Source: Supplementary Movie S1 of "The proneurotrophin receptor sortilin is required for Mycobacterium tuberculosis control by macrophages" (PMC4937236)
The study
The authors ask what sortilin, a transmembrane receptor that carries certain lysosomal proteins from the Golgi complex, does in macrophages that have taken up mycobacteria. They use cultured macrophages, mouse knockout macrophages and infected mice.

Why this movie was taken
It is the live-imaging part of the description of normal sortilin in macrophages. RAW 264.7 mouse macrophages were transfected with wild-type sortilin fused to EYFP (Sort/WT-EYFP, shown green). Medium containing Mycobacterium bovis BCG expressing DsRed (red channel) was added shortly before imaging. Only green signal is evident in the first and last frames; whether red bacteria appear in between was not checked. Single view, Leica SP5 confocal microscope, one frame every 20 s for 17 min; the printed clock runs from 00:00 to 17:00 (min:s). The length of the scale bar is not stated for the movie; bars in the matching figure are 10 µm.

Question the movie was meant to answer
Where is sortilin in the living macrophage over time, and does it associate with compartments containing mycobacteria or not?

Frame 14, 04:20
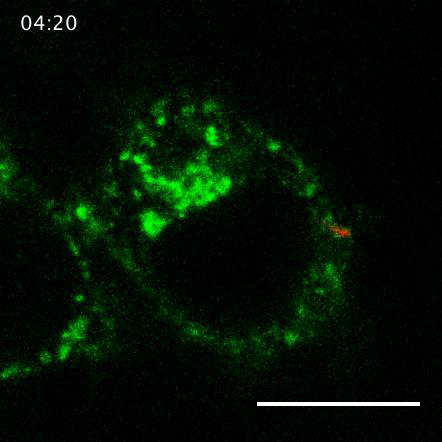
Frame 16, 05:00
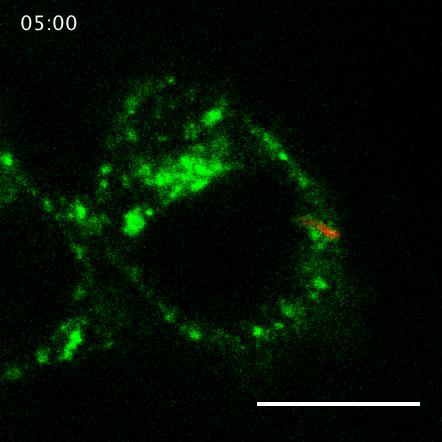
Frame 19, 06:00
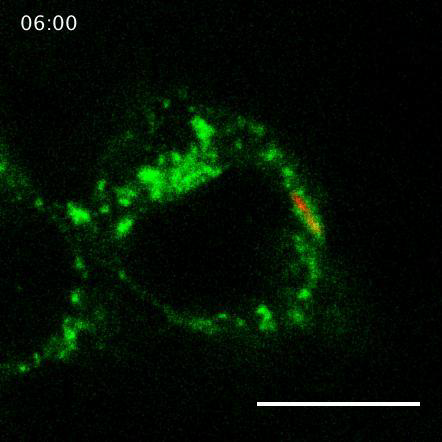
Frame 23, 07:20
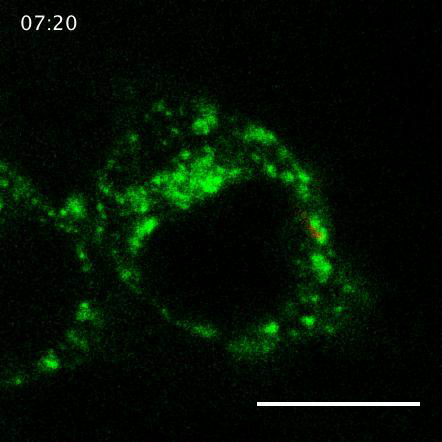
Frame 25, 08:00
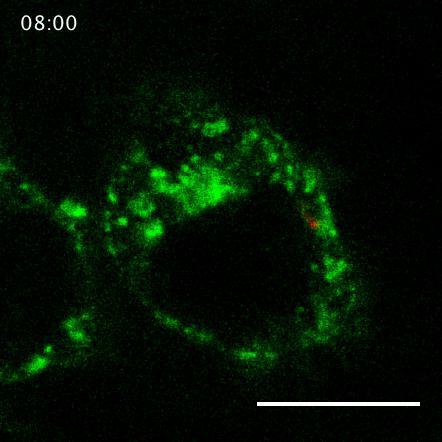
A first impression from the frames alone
A two-sided sortilin lining lasts only one to two minutes on a probable newly internalised mycobacterium. Frames: Sort/WT-EYFP sits at both rod ends at 05:20, runs along both long sides until about 07:00, is mainly outward by 07:20 and is absent as a sheath by 08:00. Later contacts are mostly small; the largest covers about half the rod at 13:40. Established: sortilin is delivered to endosomes and retrieved by retromer in other cells. Inference: a short pulse of delivery and retrieval at a young phagosome would be much faster than gradual maturation. Rod tilt during the loss and endosomes packed without fusion are live alternatives.

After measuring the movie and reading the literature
Brief sortilin sleeve around one swallowed bacterium
In the one bacterium that could be followed (1 of 1), the sorting receptor sortilin lay along both sides for about 100 seconds and was then largely gone even when the bacterium lay flat in view again, but whether it was ever in the membrane around the bacterium, and why it left, is untested.

The claim rests on 1 rod in 1 cell, in the paper's only movie. No test of phagosome sealing, of membrane lining versus docked vesicles, or of retrieval can be run on it.

What is seen. A BCG rod enters the right margin and turns to lie between nucleus and cell edge. Sortilin is already moderately enriched on first contact, becomes bright at both ends at 05:20 and covers most of both long sides until 07:00 (inner 0.69-0.92, outer 0.67-0.94 of the length). It is mainly outward at 07:20 and near background by 08:20. In each of the six two-sided frames none of about 746 placements of the same shape elsewhere on the rim is as bright. Bleed-through, bleaching and repeated frames do not explain it.

The rod tilts at 07:20-08:40, so the exact end is uncertain. Yet in eight later frames, with the rod as long and nearly as bright, shell signal is 50 against 101 with no overlap, also with smaller and slightly larger shells. Those frames were chosen by limits set after viewing; excluded short or dim frames include contacts at 09:20 and 13:00, and 13:40 has partial coverage. The sheath is largely, not wholly, gone. A nearby vacuole shows a sortilin ring for minutes, so lasting rings can be seen; it also gives bright runs as long as the rod's, so duration alone is not special.

Why it ends is inferred. From 07:40 to 09:00 the bright outer band goes from 6 to 41 px from the rod while remaining near the cell margin; green in a wide shell hardly changes. This favours endosomes crowded against the rod, some perhaps docked or fused, then parting from it. The inner side fades while the rod is still, which favours real removal, but the dark nuclear side closes in at the same time. Delivery followed by retromer retrieval therefore stays possible and unproved. The band-margin relation fails at 09:20-09:40, and band identity is assumed.

The source paper shows this rod in Fig. 1G, lined at 06:00 and bare at 09:40, while its text cites the movie for association lasting at least 15 min. Its five-phagosome average stays above zero, which speaks against complete loss as a rule. Fig. 3 and Figs S1-S2 hold no live data. Short early labels, vesicle clustering and retrieval are known on other phagosomes. What remains new is modest: in the published example full coverage lasts about 100 s. The other four single traces would be the first check.

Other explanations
1. Pulse into the phagosome membrane, then retromer retrieval: about 20%. For: near-continuous flanks at 05:40-06:00; inner side lost with the rod nearly still; fixed-cell data implicate the AP-1/GGA motif and C783 in association. Against: no carriers leaving are resolved at 20 s; outer signal remains as a band nearby; the other retrieval mutant, 787FLV, was not marked significant (183.7 against 212.5, Fig. 1J). Transfer to neighbouring endosomes would also keep local green constant. Untested.

2. Tilt or focus hides a persisting sheath: about 15%. For: visible rod shortens 47, 36, 23 px at frames 22-24, so the exact end is uncertain; no volumes. Against: shell 50 against 101 when flat; correlation of shell with rod length is weak (0.21, p = 0.25); a nearby vacuole keeps a visible ring through most frames from about 10:20 to 15:00 (fit poor at frames 29-31, 41 and after 46).

3. Passing overlap with rim endosomes or an extracellular rod indenting the cell: about 10%. For: sealing unseen; rim is narrow. Against: 0 of about 746 placements match in six frames running; the rod later stays deep beside the nucleus.

4. Bleed-through, bleaching, splicing: excluded as sole cause.

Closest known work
Nearest: PMC4937236 (source, opened). Same rod and sheath; it already reports recruitment and, after 15 min, transient contacts. What is left as new: in its own example the full two-sided coverage lasts about 100 s, inside the period it calls lasting association.

PMC3335809 (opened): Rab20 on RAW264 phagosomes peaks around 5 min then leaves; Rab5 gone within 6 min. Same: short early label. Differs: cytosolic Rabs, IgG-coated red cells.

PMC13143211 (opened): Rab7/PI(3,5)P2 vesicles cluster at young Dictyostelium phagosomes, then fuse. Same: clustering. Differs: organism, markers.

PMC2796722 (opened): V-ATPase, with a transmembrane subunit tagged, retrieved from Dictyostelium phagosomes as a dissipating vesicle cloud. Differs: late, before exocytosis.

PMC4890668 (opened): sortilin on chlamydial inclusions, fixed; no kinetics. It cites Wähe et al. 2010 (Golgi-to-phagosome transport by sortilin), which I did not open.

The opened passages give no minute-scale sortilin dwell time.

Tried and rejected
Bleed-through, bleaching, repeated frames (rejected). Chance overlap (0 of about 746 placements per frame in frames 17-22). Tilt as the only cause of the later absence (remains for the exact end). Duration as a sign specific to the rod: rejected, the vacuole sector gives equal runs. Inner-side loss as proof of retrieval: not accepted, the dark nuclear side closes in at the same time. Matching this rod to the burst in Fig. 1H: time zero and single traces are not given.

